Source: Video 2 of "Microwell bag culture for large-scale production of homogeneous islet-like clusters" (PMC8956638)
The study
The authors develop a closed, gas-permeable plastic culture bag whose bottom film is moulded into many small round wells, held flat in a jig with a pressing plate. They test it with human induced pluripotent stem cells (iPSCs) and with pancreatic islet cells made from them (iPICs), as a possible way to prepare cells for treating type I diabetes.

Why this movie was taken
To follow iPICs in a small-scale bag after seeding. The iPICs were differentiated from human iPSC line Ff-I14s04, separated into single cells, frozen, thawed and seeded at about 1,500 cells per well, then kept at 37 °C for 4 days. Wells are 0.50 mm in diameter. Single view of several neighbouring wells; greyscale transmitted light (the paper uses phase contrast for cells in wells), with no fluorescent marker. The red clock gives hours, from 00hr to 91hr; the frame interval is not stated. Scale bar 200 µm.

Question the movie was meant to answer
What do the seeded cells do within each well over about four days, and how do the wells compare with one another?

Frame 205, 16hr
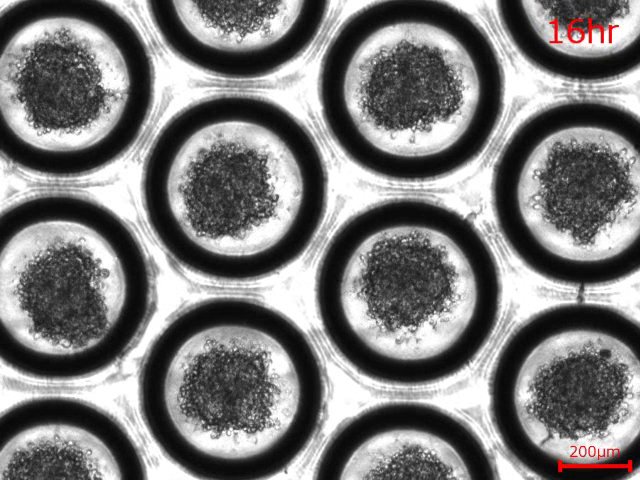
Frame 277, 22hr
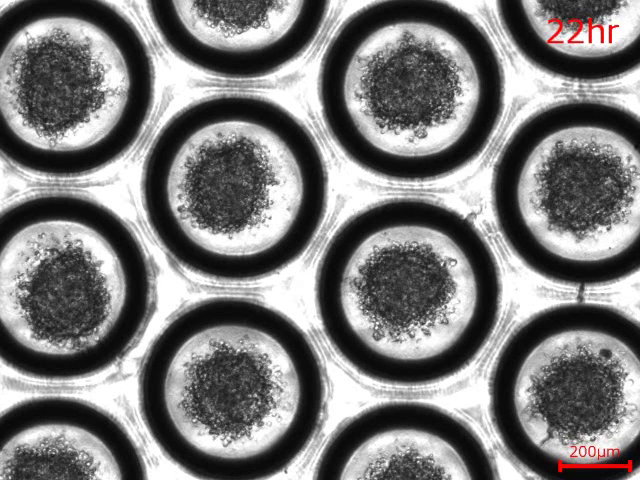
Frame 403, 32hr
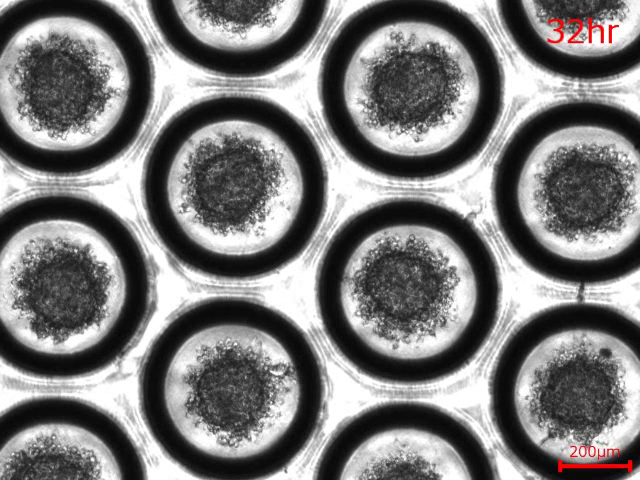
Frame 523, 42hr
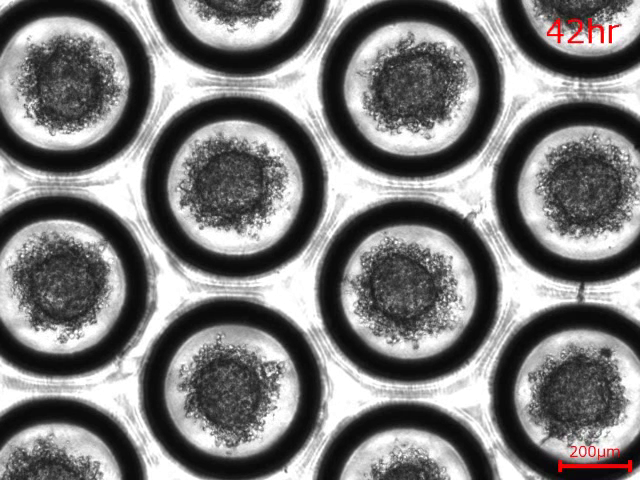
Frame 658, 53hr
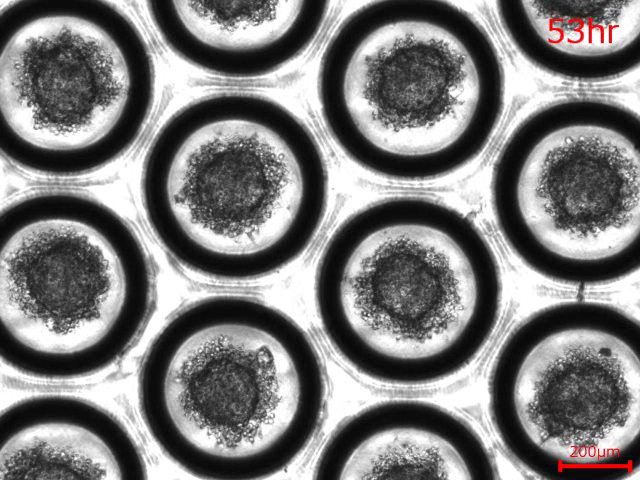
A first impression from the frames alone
Islet cells separate into a cohesive core and a persistent coat that is never visibly absorbed. Seen: from about 16 to 32 hr each aggregate divides into a compact core near 200 µm across and a coat of round, individually outlined cells. The coat remains until 91 hr in every well, with no clear incorporation. Known: cell mixtures can sort by differences in adhesion or cortical tension, and dead or weakly adhesive cells can collect at an aggregate's surface. Inference: the seeded population may hold two adhesive classes, such as healthy versus thaw-damaged cells or endocrine versus non-endocrine cells. The background describes one seeded population and does not predict two compartments.

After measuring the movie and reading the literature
Islet cell clusters keep a loose outer coat
Thawed stem-cell-derived islet cells pull together into a smooth ball in all eight wells measured, but a layer of loose round cells still surrounds every ball when the movie ends after 91 hours.

When thawed islet cells settle into a small round well, one might expect a single ball. Here, in all eight measured wells of one movie, they form a smooth core inside a coat of loose round cells that is still present at 91 h.

What cannot be tested comes first. There is no viability or identity stain, no 3D image and no never-frozen islet-cell control. The large-bag movie is too dark to serve as a repeat. The cause is therefore inferred.

The mass contracts from 328 µm at 2.6 h to about 266 µm at 20 h. Its interior loses its grain between about 8 and 13 h while the rim keeps it: the rim-to-interior texture ratio is below 1 in eight of eight wells at 2.6 h and above 2 in eight of eight at the end. A dark ring bounds the core by about 28-32 h, 168 µm across at 32 h, somewhat less than the reader's 200 µm. Neither focus nor drift explains it.

Is the coat absorbed? It is certainly not used up. But 'never absorbed' is too strong: between 32 and 76 h the ring grew in six of eight wells and shrank in two, on average by 4.4 µm, within the uncertainty of the tracing. Single cells could not be followed inward. The coat becomes steadier from hour to hour in eight of eight wells, and more so than the core, which also steadies slightly in seven. Dying cells would do this; so would packing.

The paper supplies the likely consequence without stating it. Only 33.1% of seeded cells were recovered, and harvested clusters measured 155.6 µm, nearer the core than the coated mass. Fig. 3A is ragged before harvest and smoother after, yet the text I read mentions no coat. Against a simple reading, the large bag recovered about 66% at a similar cluster size. I think the coat is mostly thaw-damaged cells (about 60%). Sorting of non-endocrine cells is unlikely, since the input was already 94% endocrine.

The architecture is known: microwell embryoid bodies had a compact core and a loose corona that was shed on transfer, and that corona was over 90% viable, a warning against calling these cells dead. What remains new is the same structure in thawed islet cells lasting to 91 h. The observation is robust within this movie; the two-adhesive-class idea is plausible only as damaged versus healthy, and unproved. A live/dead stain at 24 and 91 h with a count of the shed cells would decide.

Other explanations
1. Viable but less adhesive cells left outside, with no identity difference (about 25%). For: the viable, easily shed corona in PMC4217711; the coat moves at 18-30 h; possible slight core growth. Against: the coat grows steadier and remains about 60 h after the core forms. Steadier texture could also be packing.
2. Non-endocrine cells sorted out (about 8%). For: the authors suggest low recovery may reflect a method that eliminates non-target cells during reaggregation. Against: input was already 94.1% PDX1+CHGA+ and output about 96%, small for a coat this thick. Flow cytometry after harvest cannot show what was lost.
3. Endocrine subtypes sorting (about 4%). Against: C-peptide+NKX6.1+ was 42.4% before and about 36% after, no enrichment; no spatial stain.
4. Optical or thin-edge effect of one tissue (about 3%). Against: a dark ring separates the compartments, both are sharp in one plane, and the boundary develops under stable focus. No 3D image.
Separate from these: exchange across the boundary, including slow entry of coat cells, is not excluded; single cells could not be followed.

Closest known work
Nearest: PMC4217711 (opened, keyword passages): embryoid bodies from single human ES cells in microwells had 'a central compact core ... surrounded by a loosely-aggregated corona', and corona cells were sloughed off on transfer. Same: architecture, microwells, shedding. Differs: undifferentiated cells, 24 h, over 90% viable. Left as new: the same structure in thawed, non-dividing islet cells, and its persistence to 91 h.
PMC6096633 (opened, passages): microwell human pseudoislets, cell loss mainly at dissociation; no coat in passages returned.
PMC4549034 (opened, passages): microwell islet aggregates, live/dead at day 7; no coat in passages returned.
PMC8933508 (opened, passages): non-endocrine cells in iPICs; no coat in passages returned.
PMC13163220 (not opened, abstract only): self-aggregation removes proliferative and non-endocrine cells; relates to rival 2.

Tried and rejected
Outer-gradient contour gave a 'core' of 225-254 µm but followed the coat edge; replaced by dark-ring tracing. An earlier version returned no output. Repeated frames removed. Drift and focus tested and rejected. Video 3 proved optically unusable. Following cells by eye at 1 h steps in three windows showed no clear entry, but overlap prevents a firm negative. The first motion test used 4 wells and suggested a flat core; all 8 wells show the core rising slightly too. 'The core does not grow' was withdrawn after the per-well count.

